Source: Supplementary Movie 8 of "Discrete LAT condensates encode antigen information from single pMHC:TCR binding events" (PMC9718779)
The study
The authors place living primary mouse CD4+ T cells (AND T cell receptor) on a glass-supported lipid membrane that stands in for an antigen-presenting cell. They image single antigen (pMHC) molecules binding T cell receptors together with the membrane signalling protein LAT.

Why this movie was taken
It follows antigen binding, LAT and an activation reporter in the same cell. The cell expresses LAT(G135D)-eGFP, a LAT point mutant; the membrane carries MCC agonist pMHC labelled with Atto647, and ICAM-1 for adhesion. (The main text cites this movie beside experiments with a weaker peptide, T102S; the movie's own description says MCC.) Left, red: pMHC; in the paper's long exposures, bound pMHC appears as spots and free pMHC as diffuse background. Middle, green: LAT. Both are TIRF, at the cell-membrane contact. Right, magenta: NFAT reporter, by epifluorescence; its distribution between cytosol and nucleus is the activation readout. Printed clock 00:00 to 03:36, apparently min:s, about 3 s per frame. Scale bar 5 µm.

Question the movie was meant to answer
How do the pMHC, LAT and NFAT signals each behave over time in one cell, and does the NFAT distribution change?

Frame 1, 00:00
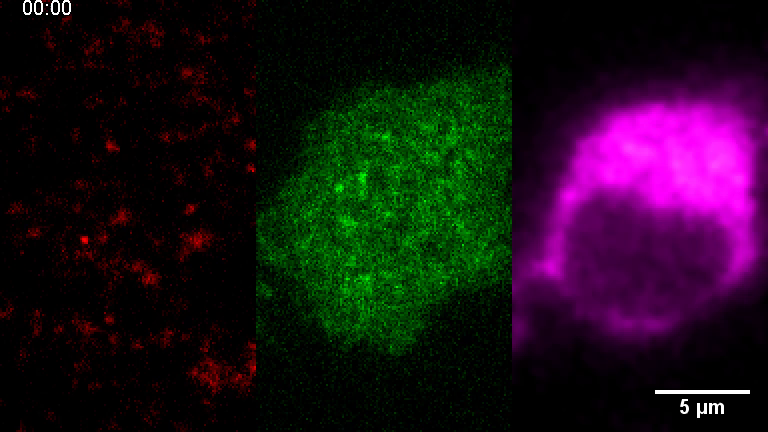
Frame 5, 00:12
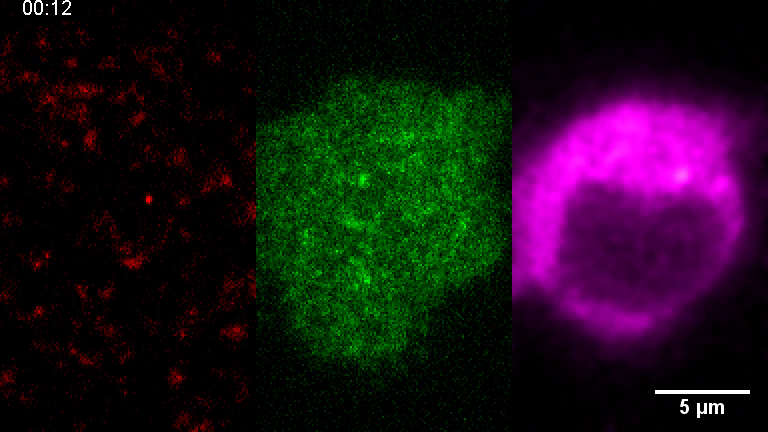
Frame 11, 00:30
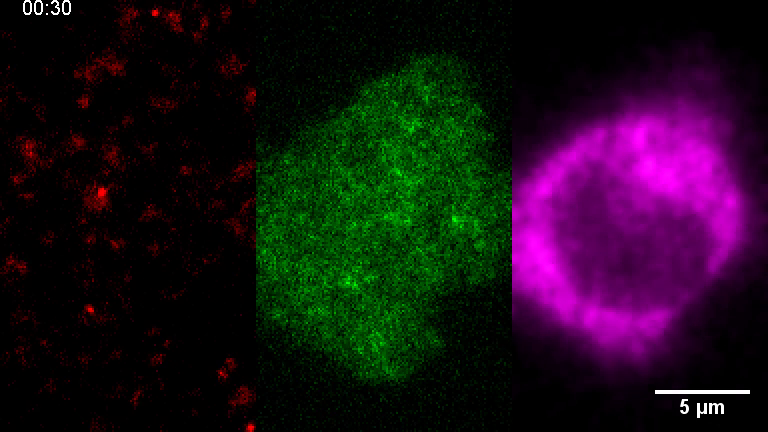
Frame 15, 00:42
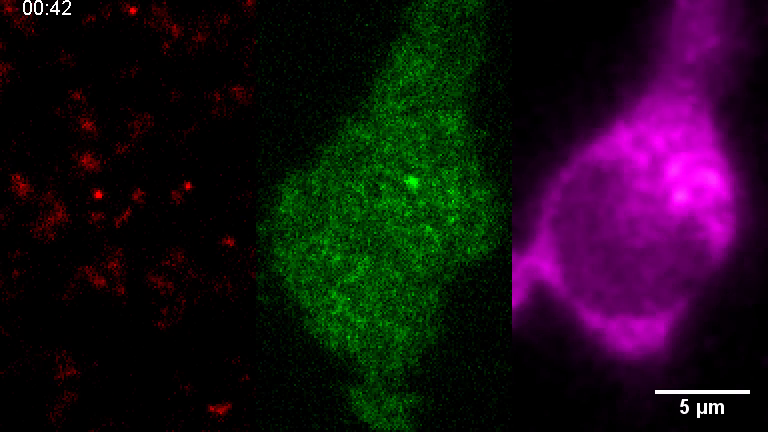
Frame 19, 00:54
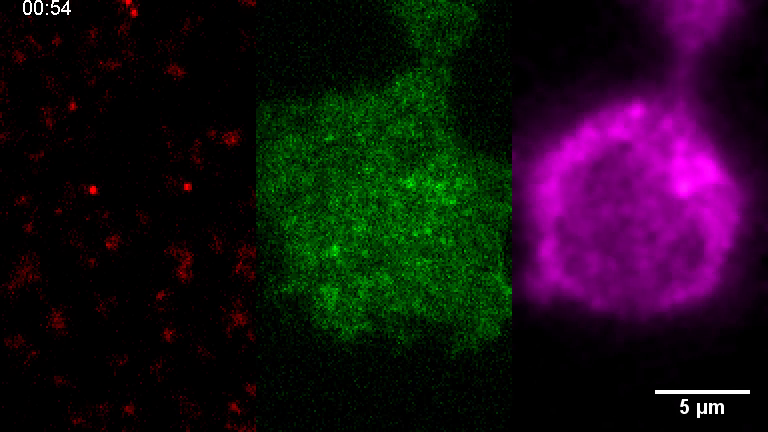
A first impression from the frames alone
NFAT distribution reverses in under 4 min, passing through an even, dimmer stage. Seen: at 00:00 a dark nucleus about 9 by 7 µm sits beside very bright cytoplasm. The interior brightens while the cytoplasmic cap dims (00:30-00:54). The cell looks evenly mottled and dimmest at about 01:03-01:24, and a bright body about 7 by 8 µm is bordered by dim lobes at 03:18-03:30. The final mass is close in size to the starting nucleus. The peak NFAT signal falls and then recovers, which bleaching alone cannot do. Inference: a reporter emptying from cytoplasm into nucleus should pass through an equal-concentration minimum and then concentrate again, so the dip and recovery add support for import beyond the end state. Import would then start by about 00:30-00:54, when only a few ligands were held, unless the cell was triggered before the movie began. Rounding, focus change and per-frame display scaling are rivals.

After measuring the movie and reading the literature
An activation reporter fills the T cell nucleus
In this one T cell the fluorescent activation reporter moves from the cytoplasm into the nucleus over about three minutes, which is the readout the movie was made to show; the brief dim stage in between is partly a change in cell shape and framing.

T cells keep NFAT in the cytoplasm until calcium signalling lets it enter the nucleus. This movie was made to show that step, and in its one cell it does. What it cannot test should come first: there is no nuclear dye, cytosolic dye, calcium signal or inhibitor, so the identity of the final bright mass and the cause of entry are inferred.

What is seen is clear. The reporter is at first excluded from a rounded nucleus and crowded into a bright cap. The nucleus then brightens about fourfold while the rest of the cell fades. The reversal holds against all three reference regions: far cytoplasm (0.33 to 2.34), a ring close to the nucleus (0.40 to 1.80) and the brightest far cytoplasm (0.24 to 1.60). The same region on the LAT channel begins and ends at 1.14, so tracking does not create it. Bleaching or gain cannot move two parts of one image in opposite directions.

Some measurements went against the first reader. The dimmest moment, about 01:12, is not the moment of equal concentration, which falls between 01:27 and 01:54 depending on the reference region. At the dimmest moment the in-frame total is down 23%, the nucleus has dimmed too, and the cell runs off the panel. The dip mixes redistribution with shape, framing or height and is weak evidence for import. The final contrast is also inflated by thin lobes, and clipped pixels understate it at both ends.

Onset is earlier than proposed. The ratio is flat for five frames, then climbs; fits give 17 s from the ratio and 5-8 s from the nucleus alone. Persistent antigen spots under the cell are then barely denser than outside. It is tempting to say hardly any ligand is needed, but the cell is already spread in frame 1, so earlier binding is unrecorded and is the simpler explanation. The paper itself notes that translocation lags.

The source paper already has the result. NFAT translocation is its readout, the equality point its scoring rule, and Fig. 6a shows another cell passing from excluded through even and dim to bright. Figs 4 and 5 and Supplementary Figs 4 and 5 show no NFAT. Neither other movie opened has an NFAT channel. Enhanced NFAT1 nuclear localisation with LAT G135D is also reported in CD8 T cells. Only a 3 s trace of one cell is left over. The finding is sound, ordinary and already explained.

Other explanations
1. Shape change or rounding of an inertly distributed reporter: explains part of the dip and some of the final contrast (thick mass, thin lobes). Against: a sharply dark nucleus fills beside fading cytoplasm, and the near-nuclear ring also reverses, 0.40 to 1.80. Sole cause about 5%. A cytosolic dye would decide; not available.
2. Focus change: NFAT sharpness steady at 0.02-0.03, though this metric is insensitive in such a smooth image; TIRF blur only at frames 36 and 39. Sole cause about 1%; contribution to the dip not excluded.
3. Per-frame display rescaling: a ratio within one image is unaffected by gain (offset and clipping aside), and the noise proxy varies by only about 10%. Under 1%. The proxy is weakened by compression and upscaling.
4. Bleaching: cannot brighten the nucleus. Under 1%.
5. Timing: triggering before the movie about 80%, few ligands in view about 20% (inference); needs first-contact imaging with calcium.

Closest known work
PMC9718779 (source, opened): nearest. Same reporter and assay, and the same dark, even, bright sequence in Fig. 6a. Left over: a 3 s sampled trace of one cell, not a new phenomenon.
PMC10063449 (opened, passages): rapid NFAT1 nuclear localisation after antigen, enhanced by LAT G135D, in CD8 T cells; isolated nuclei, not live single-cell traces.
PMC5128683 (opened, passages): NFAT1-GFP moves into the nucleus after calcium stimulation; not antigen-driven T cells.
PMC7140526 (opened, passages): NFAT1 translocation with calcium in HEK293 cells.
PMC9942117 (opened, passages): calcium and NFAT in T cells; no import trace in the passages read.
PMC3701909 (opened): same bilayer type; no match for NFAT.

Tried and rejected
LAT puncta as an activation clock: mostly 45-75 detections per frame, falling to 5-18 in blurred frames 26, 36 and 39, so dominated by grain. Peak brightness as a marker of equality: its minimum precedes equality and coincides with a 23% loss of total signal. A single exact equality time: rejected, because it ranges 01:27-01:54 with the reference region. LAT TIRF as a thickness control: used only to test the tracking, since TIRF does not report height. My first saturation counts included the scale bar; corrected in a check. Display rescaling: no sign. Repeat in other movies: no NFAT channel.

